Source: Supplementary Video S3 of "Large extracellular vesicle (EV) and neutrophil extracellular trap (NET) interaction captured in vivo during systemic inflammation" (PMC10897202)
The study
The authors use spinning disk confocal intravital microscopy in anaesthetised C57BL/6J mice to study large extracellular vesicles (EVs) and neutrophil extracellular traps (NETs) inside blood vessels during endotoxemia.

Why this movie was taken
To view neutrophil-derived EVs and NETs together in liver sinusoids of live mice injected intraperitoneally with LPS (1 mg/kg); hours after LPS are not stated for this movie. Red: Ly6G antibody (PE), on neutrophils and neutrophil-derived EVs. Violet: neutrophil elastase antibody (Alexa Fluor 647), used to mark NETs. Pink: overlap of red and violet. Dim green, where switched on: autofluorescent hepatocytes. The file opens with a title card and contains several numbered clips: 1-3 at 20x (scale bar 50 µm), 4-6 at 40x (25 µm). Clip 6a shows red alone, 6b red plus violet; the exact pairing of the other clips is unsure. Yellow arrows are the authors' examples. Recordings lasted about 10-15 min; the playback rate and frame interval are not given.

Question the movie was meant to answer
Where are the neutrophil-derived EVs relative to the elastase signal, and does this change over time?

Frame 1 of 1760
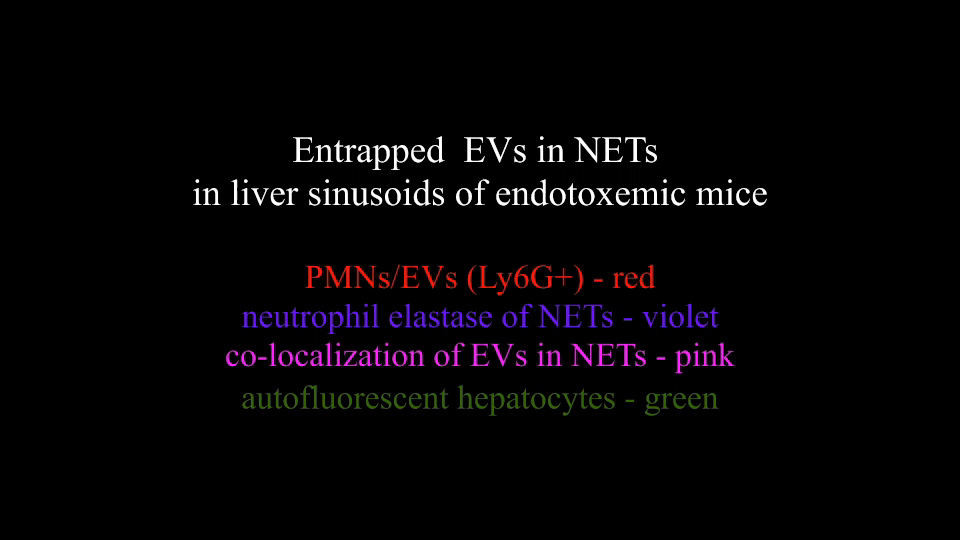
Liver sinusoids are narrow, slow-flowing capillaries between plates of hepatocytes, lined by fenestrated endothelium and patrolled by Kupffer cells. Normally few neutrophils linger there. In other endotoxemia studies, LPS acting through TLR4 activates endothelium, macrophages and platelets, and neutrophils then lodge in the sinusoids, held partly by CD44 binding to hyaluronan. Some release NETs, webs of decondensed DNA carrying histones and granule proteases such as elastase, which stick to the vessel wall and resist flow. Activated or migrating neutrophils also shed membrane as large EVs, which keep surface proteins such as Ly6G.

The experiment asks whether those EVs sit in the elastase-bearing material and stay there. Ly6G labels both whole neutrophils and their EVs, so size and shape must separate them. Elastase antibody reports enzyme it can reach outside cells, but elastase also binds neutrophil surfaces and could ride on EVs, so without a DNA stain it is not proof of a NET. Overlap alone is likewise not entrapment; an EV holding its place on elastase while blood and cells move past would be stronger evidence.

No tissue is visible yet: this is a title card, and its word "entrapped" is the authors' interpretation, so the state of the sinusoids remains unknown.

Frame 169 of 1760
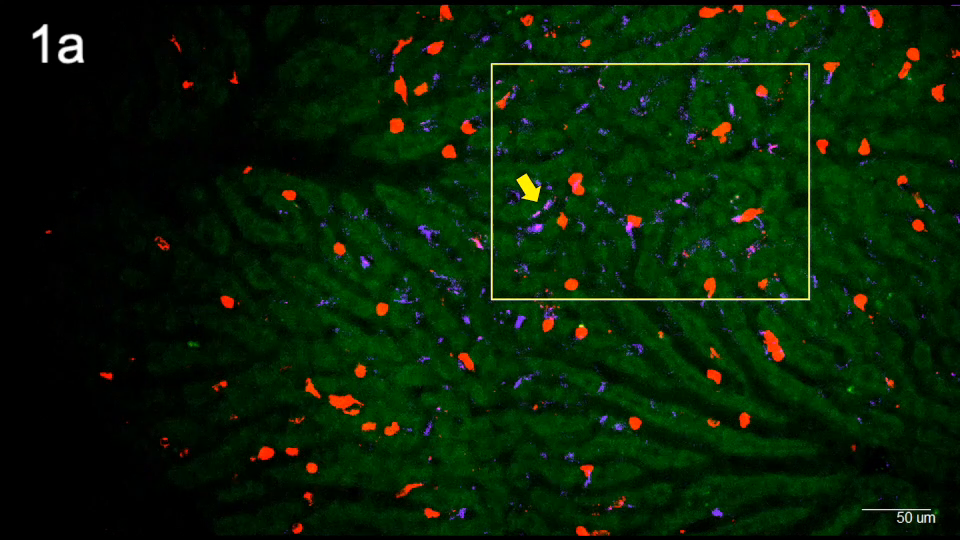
The endotoxemic liver holds many neutrophils in its sinusoids: compact Ly6G-positive bodies about 10 µm across, some stretched to fit the channels, lie scattered among the autofluorescent hepatocyte plates. The dark sinusoids converge toward wider dark areas, probably venules.

Elastase lies mostly in small patches and short strands apart from whole neutrophils, sparser toward those wider areas. This fits enzyme left on the sinusoid wall, perhaps on NETs whose parent cells have died or moved on. Kupffer cells, which line the same channels and can take up antibody or debris, could give a similar pattern.

Ly6G fragments much smaller than a cell overlap elastase at the arrow and elsewhere, as expected of EVs held in NETs, though the longer pieces could be EV clusters or cell remnants. Other Ly6G specks carry little elastase, so the overlap is selective. Where elastase abuts an intact neutrophil, it may sit on that cell's own surface. This first tissue view cannot yet show retention.

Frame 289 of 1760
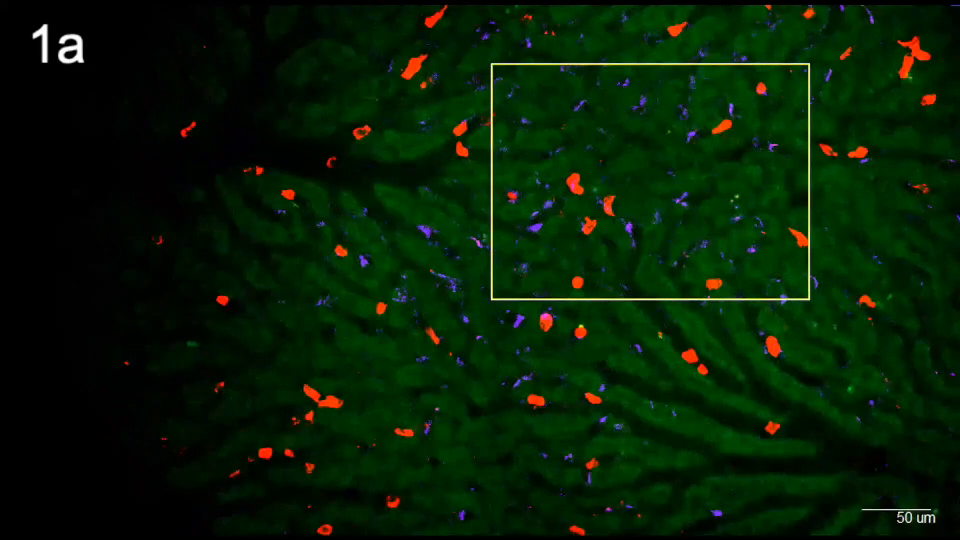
Neutrophils are crawling through the sinusoids while the elastase deposits stay put, so much of this elastase is anchored to the wall or to something fixed there. Two neutrophils that abutted elastase stretch out and pull away over successive frames, and each leaves its patch behind. That revises my earlier suggestion for these two cells: the elastase was not simply on their surface. Whether they shed it or only passed over it is unclear, since its release was not seen. Other neutrophils barely move, so arrest and crawling coexist.

The patches left behind carry some Ly6G overlap just after the cells separate, as expected if membrane fragments or EVs stick there. But this overlap is not uniformly stable: the first arrowed strands keep their place and elastase yet lose most of their Ly6G, while a few other spots stay double-positive. EVs may have detached or been cleared, though bleaching or a small focus shift could also weaken Ly6G. Retention therefore looks firmer for elastase than for the EVs.

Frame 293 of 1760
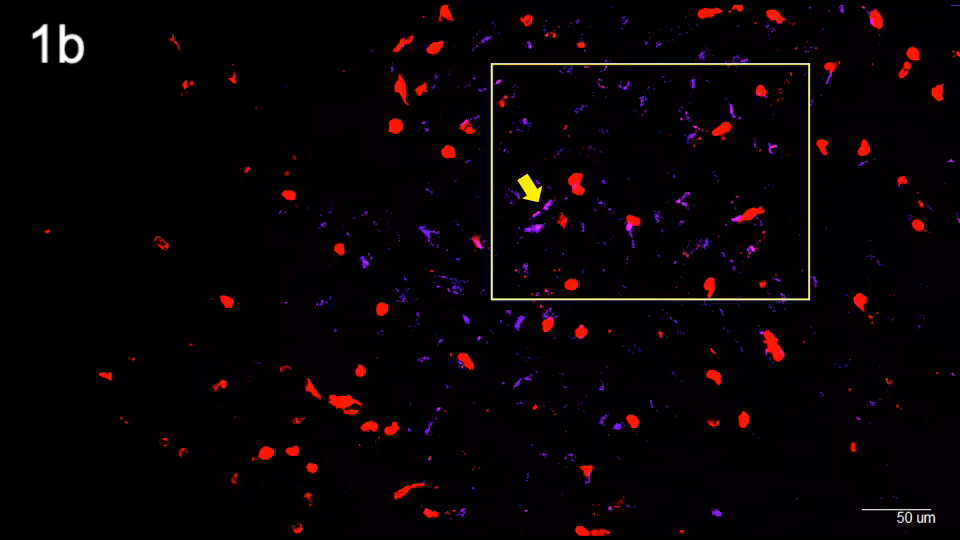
The sinusoids have not changed abruptly here: clip 1b appears to restart the same recording without hepatocyte autofluorescence. Neutrophils that had crawled away are again beside their elastase patches, so the return of Ly6G on the arrowed strands is not new EV capture.

The restart sets early and late states side by side. Elastase strands and forked patches occupy nearly the same places in both, supporting firm anchorage to the vessel wall, a NET or a resident cell. Several neutrophils also hold position, including one with a small double-positive spot, while others are displaced or replaced.

Ly6G fragments are less constant. Early on, they overlap many strands and form a beaded row along one curved sinusoid; late in 1a most of that row is gone, though elastase remains. This favours EVs or membrane fragments that are held temporarily, then detach or are cleared, although display differences, bleaching and focus still limit the comparison.

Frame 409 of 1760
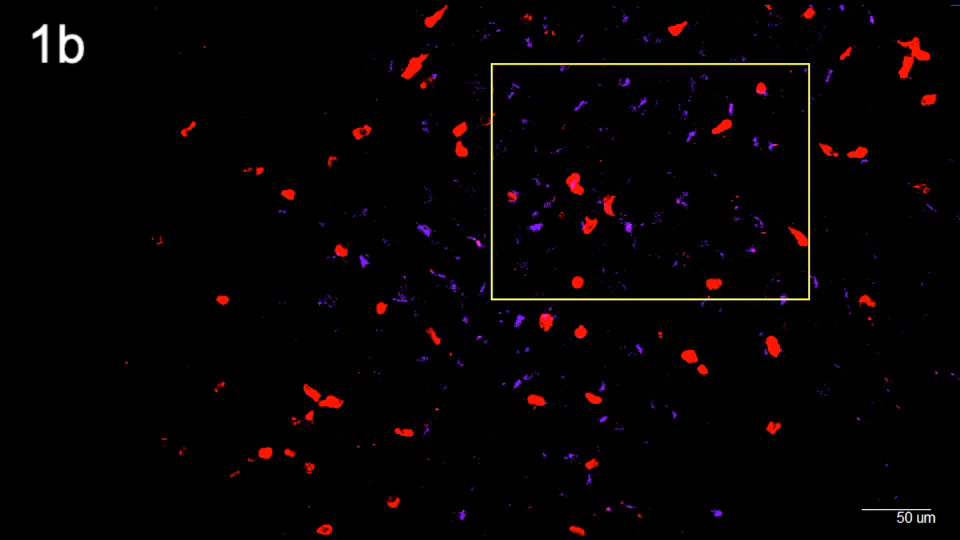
Neutrophils again crawl off their elastase deposits. This replays clip 1a rather than adding an independent event, but without hepatocyte autofluorescence the sequence is clearer. One cell thins and re-forms beside its patch, then moves steadily away; the other first draws out a tail toward its patch, then lets go and crawls on. That tail looks like a uropod, the adhesive rear of a migrating neutrophil, which could leave membrane behind.

Both vacated patches keep Ly6G overlap at first, then become mostly elastase. The arrowed strands and beaded row also lose Ly6G, while a few fixed spots stay double-positive. This uneven loss favours some EVs detaching or being cleared, although bleaching could still hide the dimmest ones.

I should qualify my claim of firm elastase anchorage: dense patches persist, but the fine strand trailing from one vacated patch fades, perhaps through release, digestion or a focus shift.

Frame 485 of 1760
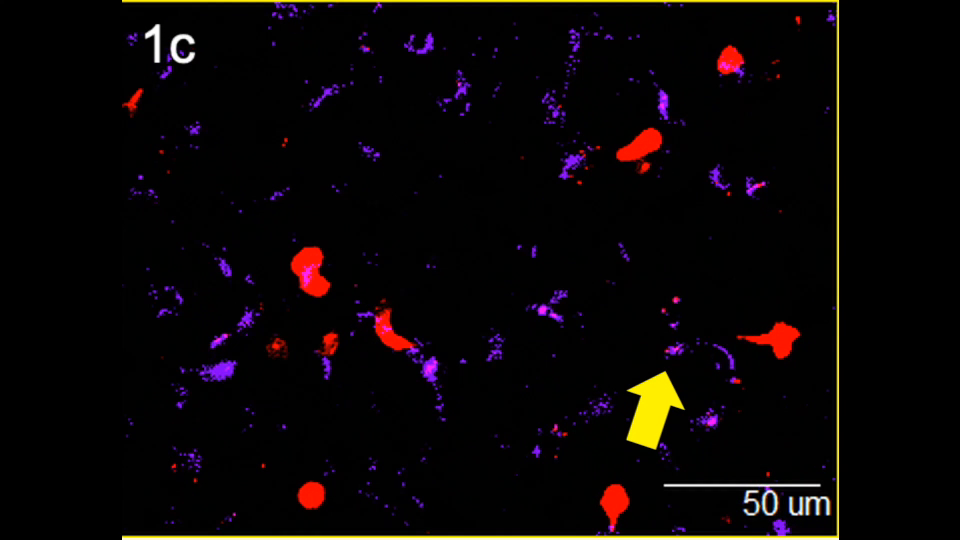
Magnifying the boxed area, clip 1c replays the same events and shows elastase-bearing material and membrane fragments changing separately. On the lower arrowed patch, Ly6G overlap largely disappears while elastase keeps its place and shape, as expected if EVs detach or are cleared from a fixed scaffold, though bleaching of dim fragments is still possible. The neighbouring strands behave the same way: most of their Ly6G overlap goes while most of their elastase stays. A small double-positive remnant persists there.

One neutrophil pulls clear of its deposit early and crawls on, later trailing a thin tail back toward it. Its deposit loses Ly6G, and its elastase switches between a compact bar and loose specks from moment to moment, so a shallow focus change is likelier than the deposit breaking down. Of the red-looking specks just beyond it, at least two also shone in the hepatocyte autofluorescence channel in 1a, so they are probably pigment granules and not EVs. The other neutrophil elongates and bends away slowly, its rear still close to a patch that keeps a double-positive core. Such tails could shed membrane, but no EV is clearly seen pinching off.

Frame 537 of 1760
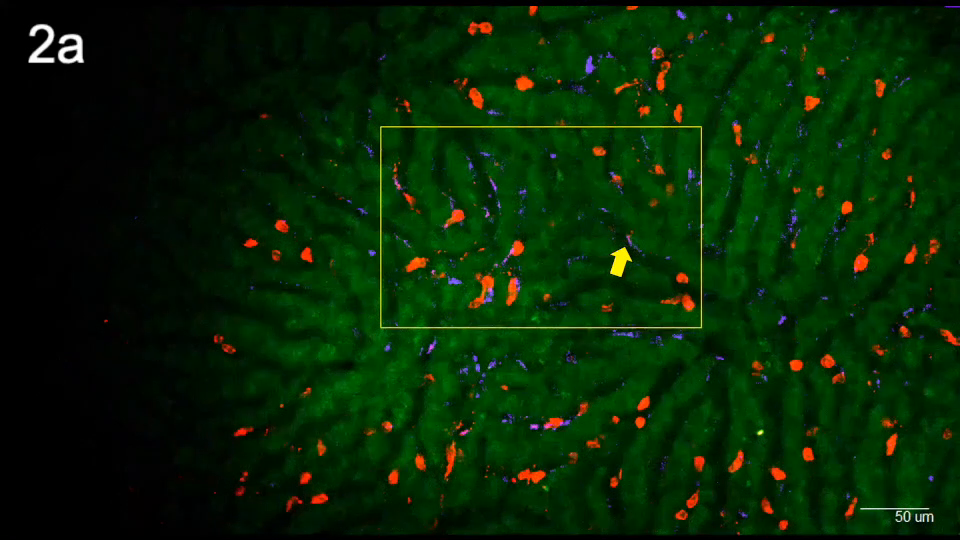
As clip 1c ends, the neutrophil beside the newly arrowed deposit shortens and draws its rear away, while the deposit stays in place. Its double-positive core remains recognisable to the end, although the overlap shrinks by about two-fifths while the elastase is nearly unchanged; a forked deposit nearby also keeps part of its core. Some EVs or membrane fragments are therefore held for a while without a cell over them, so the Ly6G losses noted earlier are less complete at these sites.

Clip 2a opens a different field, so its differences are not a later stage. Neutrophils are again scattered through sinusoids, here running in roughly parallel, converging rows. Much of the elastase forms thin strands along these channels, as expected of material on the vessel wall, whether NETs or enzyme on lining cells. The arrowed strand carries a small Ly6G fragment away from any intact neutrophil, whereas overlap beside the clustered neutrophils could belong to their own surfaces. Retention here is still untested.

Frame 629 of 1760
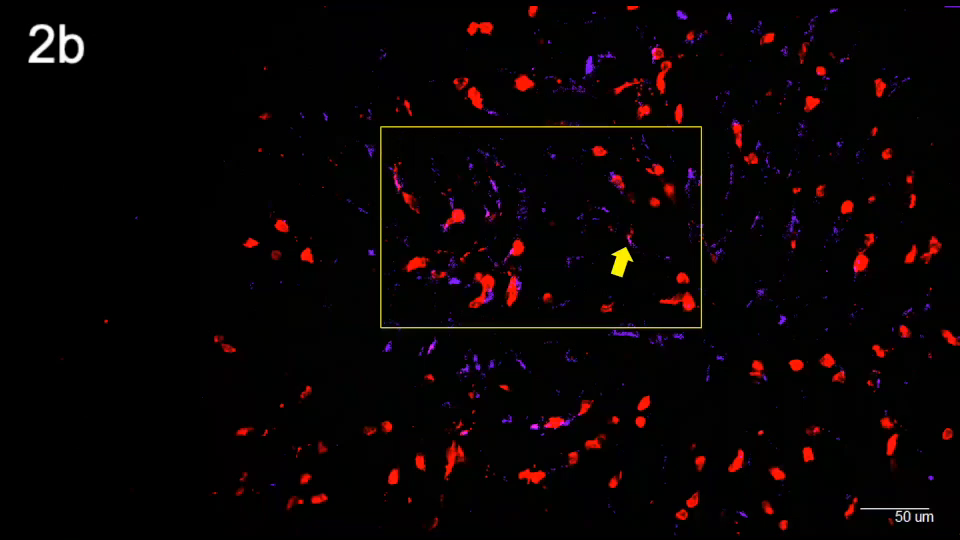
Elastase again holds its place while neutrophils move only slightly: in this field most are arrested, changing shape within their sinusoids. One neutrophil rounds up and draws back from a nearby elastase strand, where a row of small Ly6G beads that was already there remains at the arrowed site. Farther along the tissue, another shifts toward a neighbour in the same channel, leaving a compact double-positive spot fixed behind it. Both fit EVs or membrane fragments held on elastase-bearing material without a cell over them, although shedding itself is not seen.

The long central strand keeps its elastase as its Ly6G overlap weakens. By late 2a, however, whole arrested neutrophils also look dimmer and smaller, and elastase over the whole field has shrunk by about half, nearly as much as Ly6G. Bleaching, antibody loss or a focus shift therefore affects both labels here, so fading on strands is weak evidence that EVs detach.

Clip 2b then restarts the recording without autofluorescence; the brighter neutrophils and renewed overlap are its early state, not recruitment or new EV capture.

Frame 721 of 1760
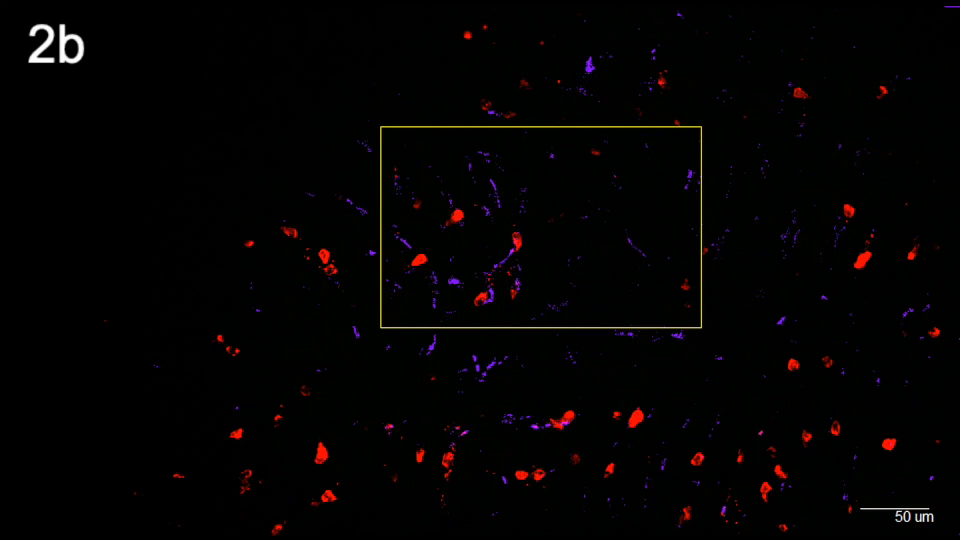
Most neutrophils stay arrested in this replay of the 2a recording, and elastase-bearing strands hold their place around them. At the first arrowed strand, Ly6G overlap shrinks early, but the neutrophils nearest to it dim over the same stretch, while those farther off stay bright. EVs may be detaching, yet a local loss of focus would explain the strand and its neighbours together. Along the curved sinusoid, a neutrophil shortens away from an elastase strand, and small Ly6G beads remain at the arrowed site for a while. The beads were there before the cell shortened, so they show retention of membrane fragments and not their shedding by this cell.

Later, whole neutrophils dim or vanish rather abruptly, and most elastase specks in the upper and right-hand tissue fade with them: there roughly three-quarters or more of both labels is lost, against about two-fifths of the Ly6G and a fifth of the elastase in the lower tissue on the other side. Loss of both labels by region suggests the tissue shifted out of focus, so it is not evidence that neutrophils left or NETs dissolved. That makes bleaching alone, one of my earlier explanations, less sufficient. In better-preserved lower tissue, a few double-positive spots persist, supporting retention at some sites only.

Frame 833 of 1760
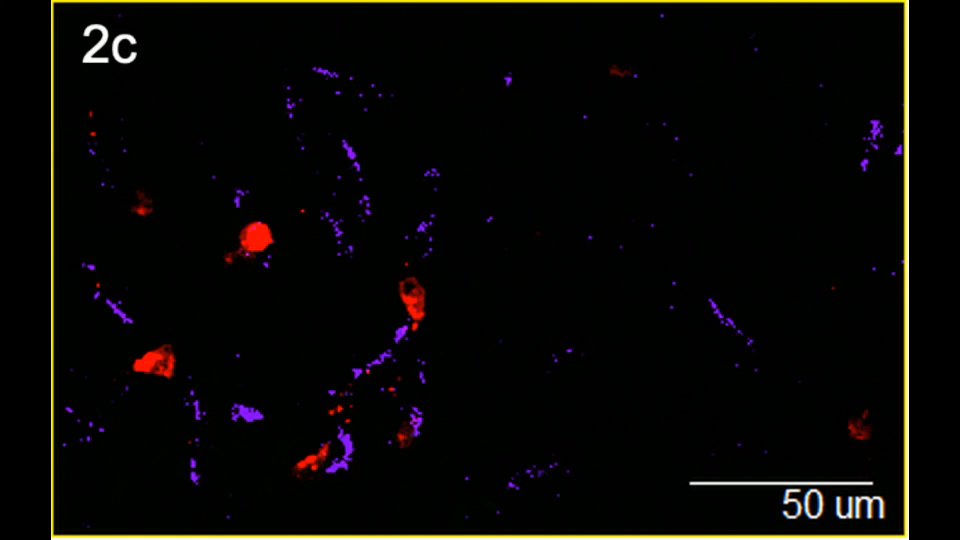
The neutrophils stay largely arrested, and this magnified replay of the 2b recording shows elastase outlasting most of the Ly6G overlap, though not everywhere. The first two arrowed strands become almost purely elastase. At the third, two Ly6G specks remain as much of the elastase disappears, so EV loss from an unchanged scaffold cannot explain every site.

A row of Ly6G specks carrying little elastase dims, recovers and then vanishes, although the brightest neutrophils beside it persist. Its final loss coincides with an abrupt drop in Ly6G across the whole box, so a change of focus is likelier than EVs being carried off. A neutrophil that comes into view about 20 µm along the channel from a fading one dims at that same step. Late on, whole neutrophils dim and two look hollow, as expected of surface label in a shifted or weaker optical section.

As the lower curved sinusoid's neutrophil shrinks from view, its elastase crescent stays, so that enzyme is fixed outside the cell. Ly6G beads also persist there, but many lie beside the elastase, and similar beads were present before the cell shortened, so they need not come from it.

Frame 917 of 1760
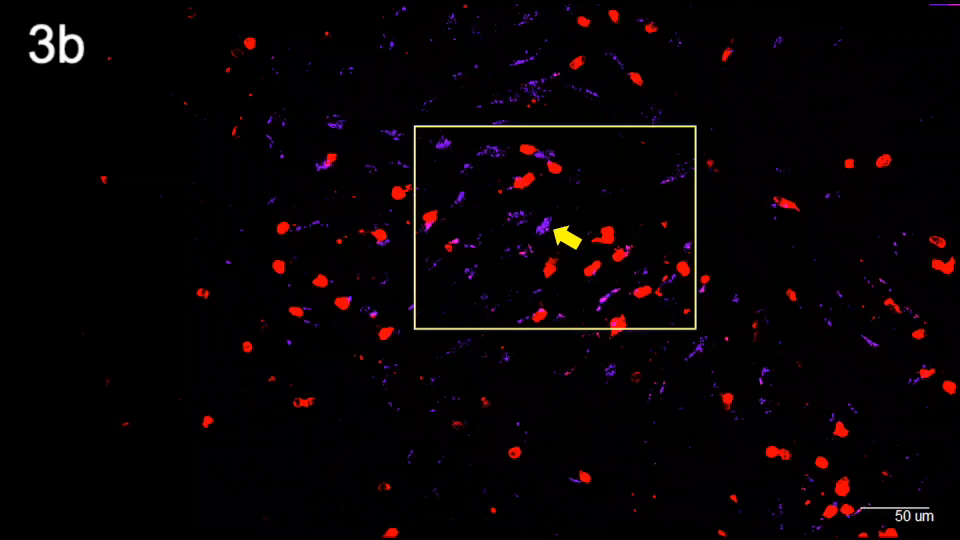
In this new field, elastase-bearing material stays in place while most neutrophils fade where they sit instead of crawling off. One does migrate: it crawls roughly 20 µm toward a short elastase strand, leaving a small double-positive spot under its starting position. The central arrowed patch and nearby strands keep their positions as neighbouring Ly6G-positive cells shrink from view. That patch is clumped, about a cell wide and carries little Ly6G, so a NET or a Kupffer cell that bound or took up elastase could explain it.

A few small double-positive fragments also hold their place away from whole neutrophils, as expected of retained EVs, then weaken. Their fading is not good evidence of release, since whole cells almost all go, elastase over the field falls by about three-quarters and hepatocyte autofluorescence halves. Yet one neutrophil brightens late without moving far as its neighbours vanish, so uniform bleaching is not enough; shifts in depth or cell shape probably contribute.

Clip 3b returns to the early state without autofluorescence. Its stronger overlap on the same strands probably reflects display settings, not new EV capture.

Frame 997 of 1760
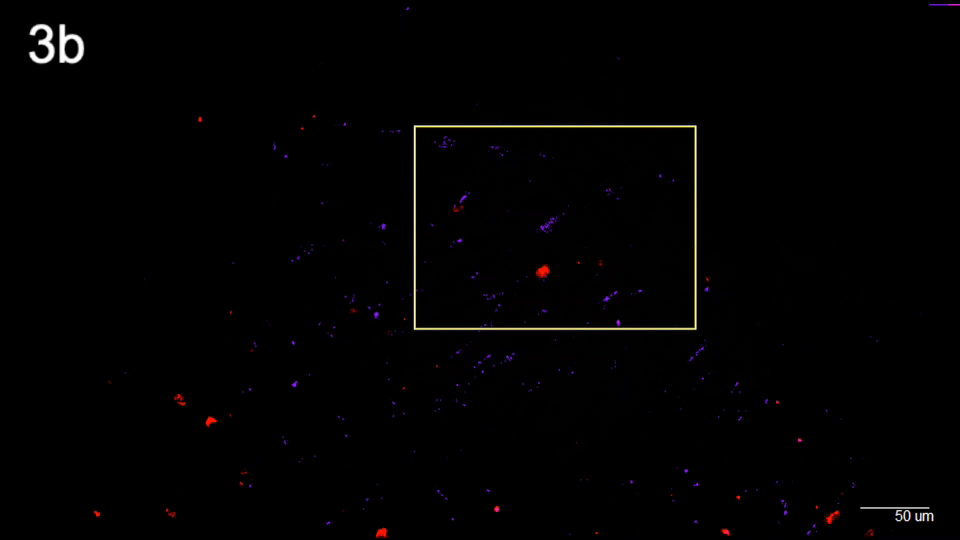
Elastase deposits stay anchored while the Ly6G-positive population fades from view, mostly cell by cell in place and earliest in the upper tissue. Because outlying elastase thins too, this again looks like a drifting focal plane plus label loss, with no sign of neutrophils leaving.

The one migrating neutrophil of 3a is easier to follow here: it crawls roughly 20 µm toward a short elastase strand and ends beside it, dim. One approach does not show attraction to elastase. The small double-positive spot beneath its starting position stays put after it leaves, then weakens, as expected of an EV or membrane fragment held there.

The central patch and the second arrowed one keep their positions with almost no Ly6G, so not all elastase-bearing material carries detectable EVs. The third arrowed strand starts double-positive and becomes mostly elastase; as neighbouring cells dim as well, EV detachment cannot be separated from label loss. The neutrophil below the central patch rounds up and brightens before dimming, so shape or depth also affects its signal.

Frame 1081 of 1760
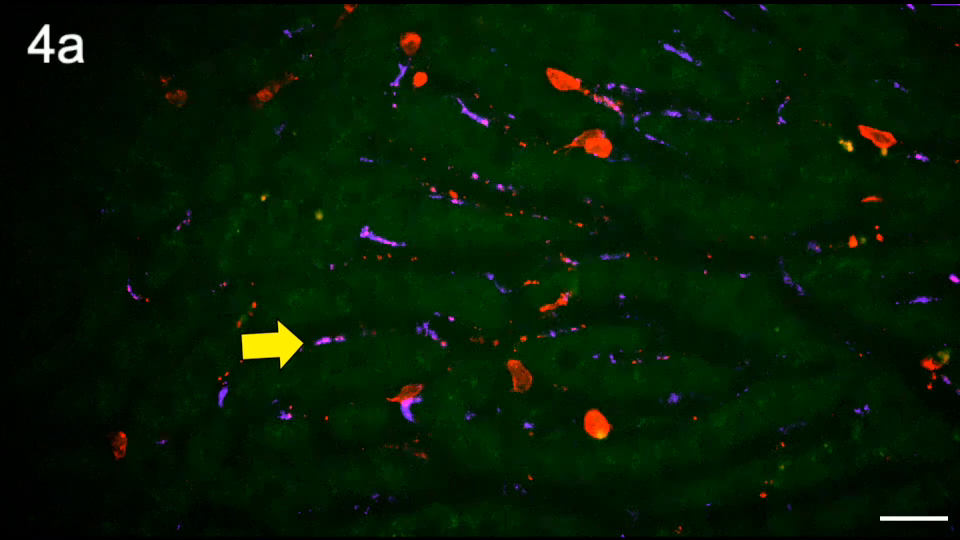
Whole neutrophils fade from view in this magnified replay of the 3b recording, while elastase keeps its pattern. The crawling neutrophil again reaches the upper-left strand, and the double-positive spot under its start stays behind, mostly as elastase. Another small spot and the lower arrowed strand also lose Ly6G. A small elastase cluster that appears to keep Ly6G specks after nearby neutrophils fade is not good evidence of EVs: in 3a the same cluster and its neighbour emitted strongly in the hepatocyte autofluorescence channel, so the specks are probably pigment, perhaps inside a Kupffer cell. The two arrowed granular patches carry almost no Ly6G; their many puncta fit enzyme taken up by a Kupffer cell as well as a patchy NET.

Clip 4a opens a new field at higher magnification. Elastase strands and rows of micrometre-sized Ly6G beads follow the sinusoids; some beads overlap elastase, including on the cell-free arrowed strand, but many do not. One neutrophil has double-positive material at its tapered end, perhaps a shedding uropod, though no shedding is visible.

